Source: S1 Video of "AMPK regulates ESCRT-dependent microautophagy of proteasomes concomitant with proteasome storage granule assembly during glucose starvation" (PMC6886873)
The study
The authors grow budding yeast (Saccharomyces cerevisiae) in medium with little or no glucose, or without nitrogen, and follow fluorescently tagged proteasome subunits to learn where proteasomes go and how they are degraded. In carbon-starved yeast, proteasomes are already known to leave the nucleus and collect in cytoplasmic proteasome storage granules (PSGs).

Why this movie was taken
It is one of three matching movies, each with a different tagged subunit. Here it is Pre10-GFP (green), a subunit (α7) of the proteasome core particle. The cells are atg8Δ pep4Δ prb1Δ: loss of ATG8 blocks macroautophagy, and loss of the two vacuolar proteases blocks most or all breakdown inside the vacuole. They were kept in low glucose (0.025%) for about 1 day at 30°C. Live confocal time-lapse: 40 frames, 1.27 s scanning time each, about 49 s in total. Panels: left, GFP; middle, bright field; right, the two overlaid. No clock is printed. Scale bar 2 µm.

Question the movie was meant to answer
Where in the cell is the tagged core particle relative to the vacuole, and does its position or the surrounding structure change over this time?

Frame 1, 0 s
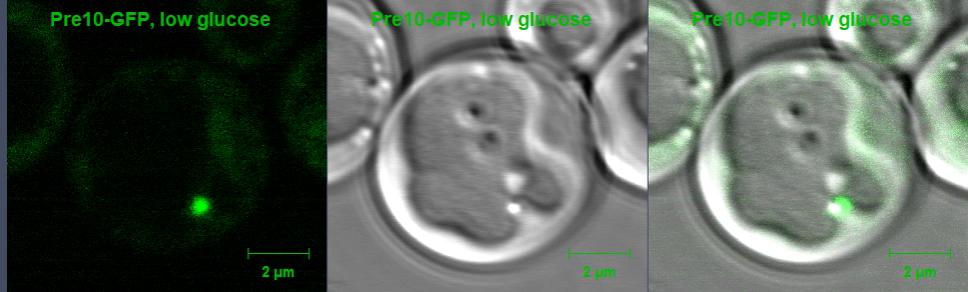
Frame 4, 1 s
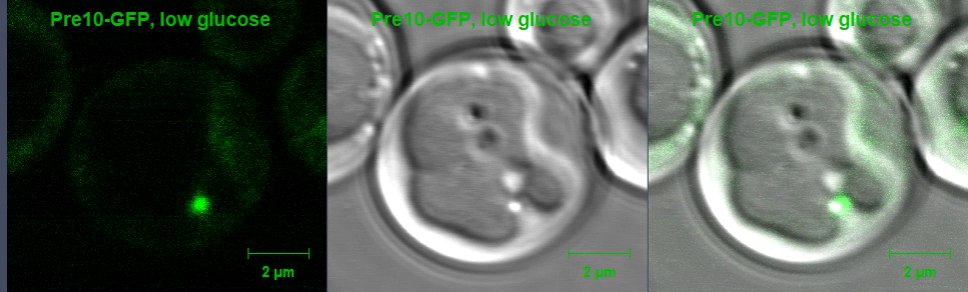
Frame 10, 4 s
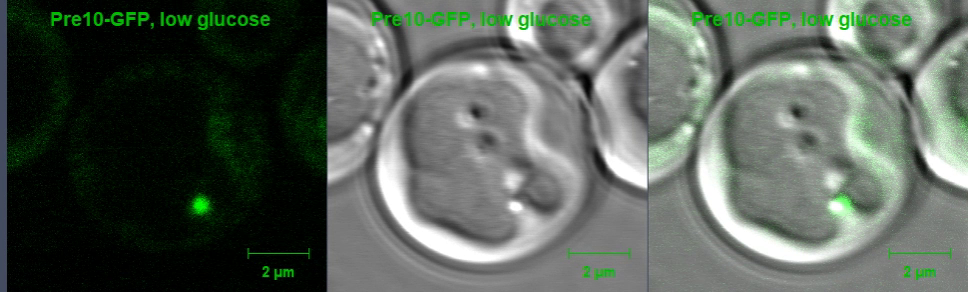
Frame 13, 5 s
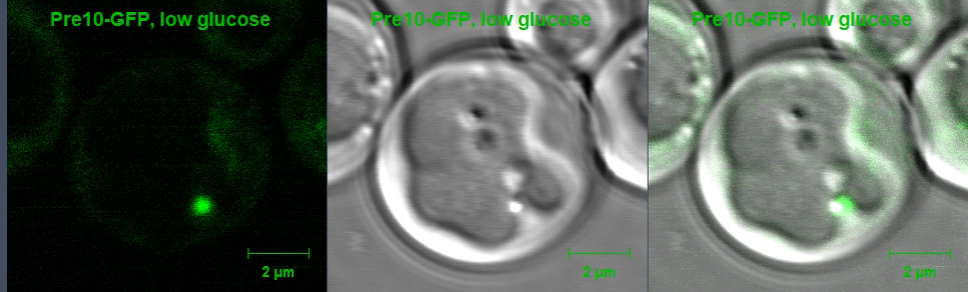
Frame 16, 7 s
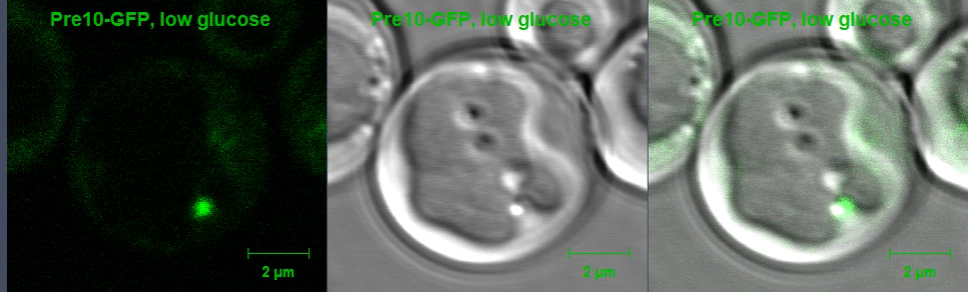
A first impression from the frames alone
The core-particle focus sits for 49 s in a membrane-bordered cup at the vacuole surface, with no closure and no escape. Seen: the single compact Pre10-GFP focus lies under the arching dark border of the small lobe, beside a deep fold. A strip of cytoplasm reaches it from the cell periphery throughout. It wanders by about 0.2 µm at most, while the vacuole membrane flexes repeatedly. Known: macroautophagy is blocked by atg8Δ, so vacuolar uptake would need another route such as microautophagy. Inference: this is either a PSG docked in a stable cleft or a stalled or slow microautophagic invagination. The geometry resembles an uptake cup but shows no progress on the scale of seconds, which would make enclosure a slow or rare step.

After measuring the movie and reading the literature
Proteasome clump stays parked beside the vacuole
In a starved yeast cell, a clump of stored proteasomes stayed in one small pocket beside the vacuole for the whole 49-second movie, an association the authors had already described, and the movie cannot tell whether the pocket is swallowing the clump or merely next to it.

No membrane dye, z-stack or longer recording exists for this movie, so neither a sealed pocket nor a slow uptake step can be tested. What can be tested is whether the proteasome focus stays put, and it does.

When yeast run short of glucose, proteasomes leave the nucleus and gather in storage granules. The authors blocked macroautophagy and vacuolar digestion and asked where the granules lie. Here the file holds 39 distinct scans with about 12 nm of stage drift. Two positions of the focus never differ by more than 0.20 µm. Foci in the other two movies are as stable, so this holds in 3 of 3 cells. An open arch over the focus appears in only 1 of 3. A stable place does not need a cup.

In this cell the arch is 0.36 µm deep and a wedge of cytoplasm at least 0.50 µm wide leads to it. Artificial bars of 0.2 µm or thicker painted across that wedge were detected in every scan; a narrowing of 0.2 µm was detected in only 13 of 39. Complete closure in this plane is therefore excluded, but modest narrowing is not. One measurement goes the other way: the bright-field image darkens at the focus during the first 24 scans. The cause is unknown. The arch itself may be partly the optical shadow of a neighbouring refractile granule (inference).

I favour a storage granule resting in a cleft between vacuole lobes (about 60%). In wild type such granules lie free in cytoplasm by electron microscopy and can touch the vacuole. A stalled uptake cup remains possible (about 17%). This strain does take proteasomes up: by about four days the vacuole holds labelled vesicles, largely absent when ESCRT is lost. These are about 0.1 µm wide, against 0.43 µm for the focus, so swallowing it whole that way seems unlikely (inference). Forty-nine seconds cannot separate slow, rare and absent.

The paper already reports the association with vacuolar invaginations, in text, Fig 6C and video legends. Its response letter says the time-lapse suggests direct uptake; the movies show association only. What remains new is measurement, not a finding.

A bright granule lies 0.2 to 0.3 µm from the focus in 3 of 3 movies. Chance gives this in 10 to 13% of random positions per cell, and the granule is unidentified, so it is only a lead. A lipid dye and vacuole membrane marker, in z-stacks over an hour, would settle both questions.

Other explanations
1. Slow or stalled microautophagic invagination around the PSG, about 17%. For: arch-like border, genotype, EM vesicles, darkening at the focus. Against: no consistent change in depth or wedge width, no complete in-plane closure, arch in only 1 of 3 cells. 49 s is too short to call a step slow or stalled. 
2. Small amounts of proteasome leave the PSG edge in ~0.1 µm vesicles, below resolution, about 10%. For: Fig 6E vesicle size; ~81% of intravacuolar gold lies on vesicle edges. Against: no budding or lumenal signal seen, though the movie could not detect it. 
3. The cup is mainly optical (granule shadow plus lobe edge in another plane), about 10%. For: shading direction, adjacent granule. Against: the arch runs smoothly into the lobe border. 
4. Irreversible aggregate or IPOD, about 3%. About 10% of PSGs overlap Hsp42 in wild type; untested here. 
5. Drift or repeated frames cannot explain the stability: drift ~12 nm, 39 distinct scans.

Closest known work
Nearest: PMC6886873 (source; passages, figures and letter opened): same movie and same association; what is left is only motion and arch measurements over 49 s. 
PMC12096180 (opened): Pep12 needed for intralumenal vesicles and proteasome microautophagy in low glucose; immuno-EM at 4 days, no live imaging of a cup. 
PMC11920827 (passages opened): proteasome condensates repeatedly contact and release the nuclear periphery after glucose recovery; different site and condition. 
PMC3735599 (passages opened): cites PSGs as mobile cytoplasmic structures; immobile dots near the nucleus during formation. This differs from the stable foci here, though over 49 s only. 
PMC8348048 (passages opened): lipid droplets dock at vacuolar microdomains and enter by invagination; related geometry, different cargo. 
PMC11911490 (passages opened): review of PSGs; no such cup in the passages read. 
Abstracts only: PMC4588042 (granules migrate as stable entities in cytoplasm), PMC7542719 (ESCRT in yeast microautophagy), PMC5462540 (raft-like vacuole domains engulf lipid droplets).

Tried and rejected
Signal loss as uptake: not supported, nuclear/cytoplasmic signal in the same cell falls as much (50% against 43%), although a neighbour falls only 19% and S3 shows no fall. Progressive closure: depth and wedge widths show no consistent trend and complete in-plane closure would have been detected. Late dark patch as closure: not accepted, it coincides with heavier compression, but the earlier darkening at the focus does not and stays unexplained. Second granule track in the main movie unreliable (y SD 259 nm), not used. First granule-proximity test used wrong cell centres for two movies and missed the granule; its lower p values (0.023, 0.032) were discarded for a check. GFP panel-shift estimate in the overlay was corrupted by the granule; the 320 px spacing from scale bars was used. The 1.39 µm edge range at one column is an edge-picking jump at the fold, not used.

